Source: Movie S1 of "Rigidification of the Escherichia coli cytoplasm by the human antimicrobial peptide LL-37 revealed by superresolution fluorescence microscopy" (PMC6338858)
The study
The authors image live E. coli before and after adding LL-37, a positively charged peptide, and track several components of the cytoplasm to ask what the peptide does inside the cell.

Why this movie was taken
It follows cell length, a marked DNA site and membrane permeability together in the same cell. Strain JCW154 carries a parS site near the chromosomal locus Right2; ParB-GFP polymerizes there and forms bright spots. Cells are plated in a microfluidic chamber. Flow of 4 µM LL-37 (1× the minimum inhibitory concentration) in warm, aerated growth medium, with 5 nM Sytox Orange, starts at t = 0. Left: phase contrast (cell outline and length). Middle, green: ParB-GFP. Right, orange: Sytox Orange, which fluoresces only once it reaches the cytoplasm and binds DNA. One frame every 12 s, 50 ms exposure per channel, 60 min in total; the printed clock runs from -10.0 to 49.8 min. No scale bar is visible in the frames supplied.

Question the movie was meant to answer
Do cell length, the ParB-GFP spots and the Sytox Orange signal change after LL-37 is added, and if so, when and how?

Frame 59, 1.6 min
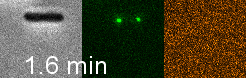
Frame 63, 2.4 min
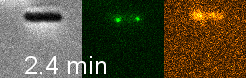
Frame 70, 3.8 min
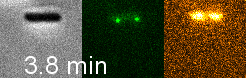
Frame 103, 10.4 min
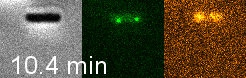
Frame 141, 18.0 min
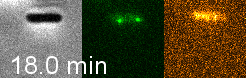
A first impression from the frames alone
DNA-bound dye peaks, falls by about half, then recovers while LL-37 and dye keep flowing. Seen: the two lobes are brightest at about 3.6 to 7 min, clearly weaker at 12.2 and 13.8 min, and brighter again by 22 to 25 min. The phase outline and ParB-GFP foci stay sharp through the dip, so gross defocus is unlikely. Inference: simple filling of sites, progressive displacement by LL-37, or bleaching alone would not give a lasting recovery. LL-37 may first cover or condense the DNA, then rearrange onto other polyanions such as ribosomes and RNA, reopening dye sites. A mundane rival is that at 5 nM, other cells that become permeable later deplete the dye locally.

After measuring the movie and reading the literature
Dye in a dying bacterium dips, then returns
In one E. coli cell opened by the peptide LL-37, the glow of a DNA dye rose, fell by about 60% and came back to about 70% of its peak; the paper plots a similar fall without comment, and the cause, most likely dye loss and limited dye supply, is untested.

The decisive tests (excess dye, a reference cell, many cells aligned to their own opening) cannot be run on these files, so the cause below is inferred. What is seen is clear, in one cell of one. When LL-37 opens this bacterium about two minutes after flow starts, the DNA dye floods in. Its signal reaches 84 units at 4-5 min, falls to 32 by 13-14 min and returns to 54-65 by 20-24 min, with a mean near 61 from 22 to 50 min. The fall is about 61%, more than "half"; both nucleoid lobes share it. Clipping at the peak only understates it. The dye image is no wider in the dip and a wider window finds no missing light, so defocus is rejected, although phase edges sharpened by about 9% later.

The reader's explanation, peptide covering DNA and then moving to RNA, is not supported. In Fig. S11, six of six cells exposed to LL-37 long before the dye still lit up at once, then faded, in three of them with no peptide flowing. The fade follows dye arrival or light, not peptide entry. Labelled peptide stays in three of three cells (Fig. S10), though movement within the cell is not excluded.

I favour dye loss with limited supply, at about 50%. The minimum coincides with the time when nearly all cells in a separate experiment had opened (Fig. S1). With 5 nM dye in a 50 µm channel, an early cell could load first, lose dye to bleaching or later cells, and be refilled. Several results speak against a simple version. The S11 cells were all open already, and none of six clearly recovers. Fig. 1B has its minimum at 21-25 min. The gap between the lobes fills from 0.56 to about 0.8 of lobe brightness and stays so, which supply does not predict and DNA remodelling might. A glow from a probable neighbour also dips, but its timing relative to this cell is too uncertain (fall lag 0.7±1.1, recovery -1.1±2.1 min) to say which clock it follows. Weak shared flicker and the lack of a 561 nm reference leave illumination drift possible.

The paper plots the behaviour without comment: Fig. 1B shows a peak, a fall and a small upturn just before the plot ends. Figs. 2 and S2 show only locus motion. What the movie adds is a larger, lasting recovery in one cell. Related plots in PMC5509375 and PMC8880245 were not viewable here. The practical lesson is modest: at this dye dose, Sytox brightness after onset should not be read as the state of the DNA.

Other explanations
1. LL-37 covers or condenses DNA, then moves to RNA/ribosomes (first reader), about 18%. For: massive LL-37 binding to polyanions is the paper's view; the gap between lobes fills in from 0.56 to about 0.8 and stays. Against: 6 of 6 S11 cells, loaded with LL-37 for 54-80 min, bound dye brightly and then fell anyway; labelled LL-37 rises and stays in 3 of 3 cells (Fig. S10), though total signal cannot show movement inside. S11 does not test the recovery. Untested directly: no peptide channel.
2. Illumination drift or moving laser fringes, about 12%. For: no independent 561 nm reference; the neighbouring glow also dips; frame-to-frame changes are weakly shared (L-R r=0.23, cell-upper-left corner 0.36, cell-upper-right corner 0.28, n=173; part is the cell's own scatter, as cell vs corner difference is 0.12). Against: slower fluctuations are not shared (r about 0.10, n=35); other runs show similar falls.
3. Temporary resealing plus bleaching, then reopening, about 8%. For: reported for melittin, partial healing for a defensin. Against: 6 of 6 S11 cells permeable at 54 or 80 min (later than the dip); LL-37 is given as a contrast for GFP loss.
4. Constant bleaching alone, about 4%. Loss is about 3.3% per frame at 8-13.4 min, half-time 4.1 min, with 488 nm light at about 100 W/cm2 each cycle. It cannot give recovery.
5. Defocus, about 3%: dye width and wide integral unchanged.
6. Something else, about 5%.

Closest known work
Nearest: PMC6338858 (the source, opened). Same dye, dose and rig; Fig. 1B plots peak, fall and a small upturn. Left as new: one cell recovering to about 70% and holding to 50 min, with a fuller gap between lobes.
PMC5509375 (opened by passages): LL-37 with 5 nM Sytox Green; passages use the onset only; its plotted trace (Fig. 1B) was not viewed, so a dip there is not excluded.
PMC8880245 (opened by passages): defensin with Sytox and partial healing; cites melittin re-sealing and re-permeabilization; different peptides; its trace was not viewed.
PMC6298785 (opened by passages): cells take up and retain LL-37, also without DNA; depletion of peptide, not dye.
PMC4557362 (opened by passages): Sytox Orange binding kinetics depend on tension and ionic strength, on purified DNA.
Searches gave no direct match in titles and openings.

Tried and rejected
Clock test with the neighbour glow, four regions: inconclusive, and not used as evidence for supply (an earlier estimate in a check gave mid-fall 9.9±0.3 vs 10.5±0.7 and mid-recovery 18.1±0.6 vs 16.0±1.2 min). Saturation and display table: dip survives. Defocus: rejected by width and wide integral, although phase edge slope rose about 9%. Repeated frames: none. Free-dye background: excess 1-2 units, mostly scattered light, so no supply test. Shared flicker: weak frame to frame, absent at slower scale. S5: no dye channel.

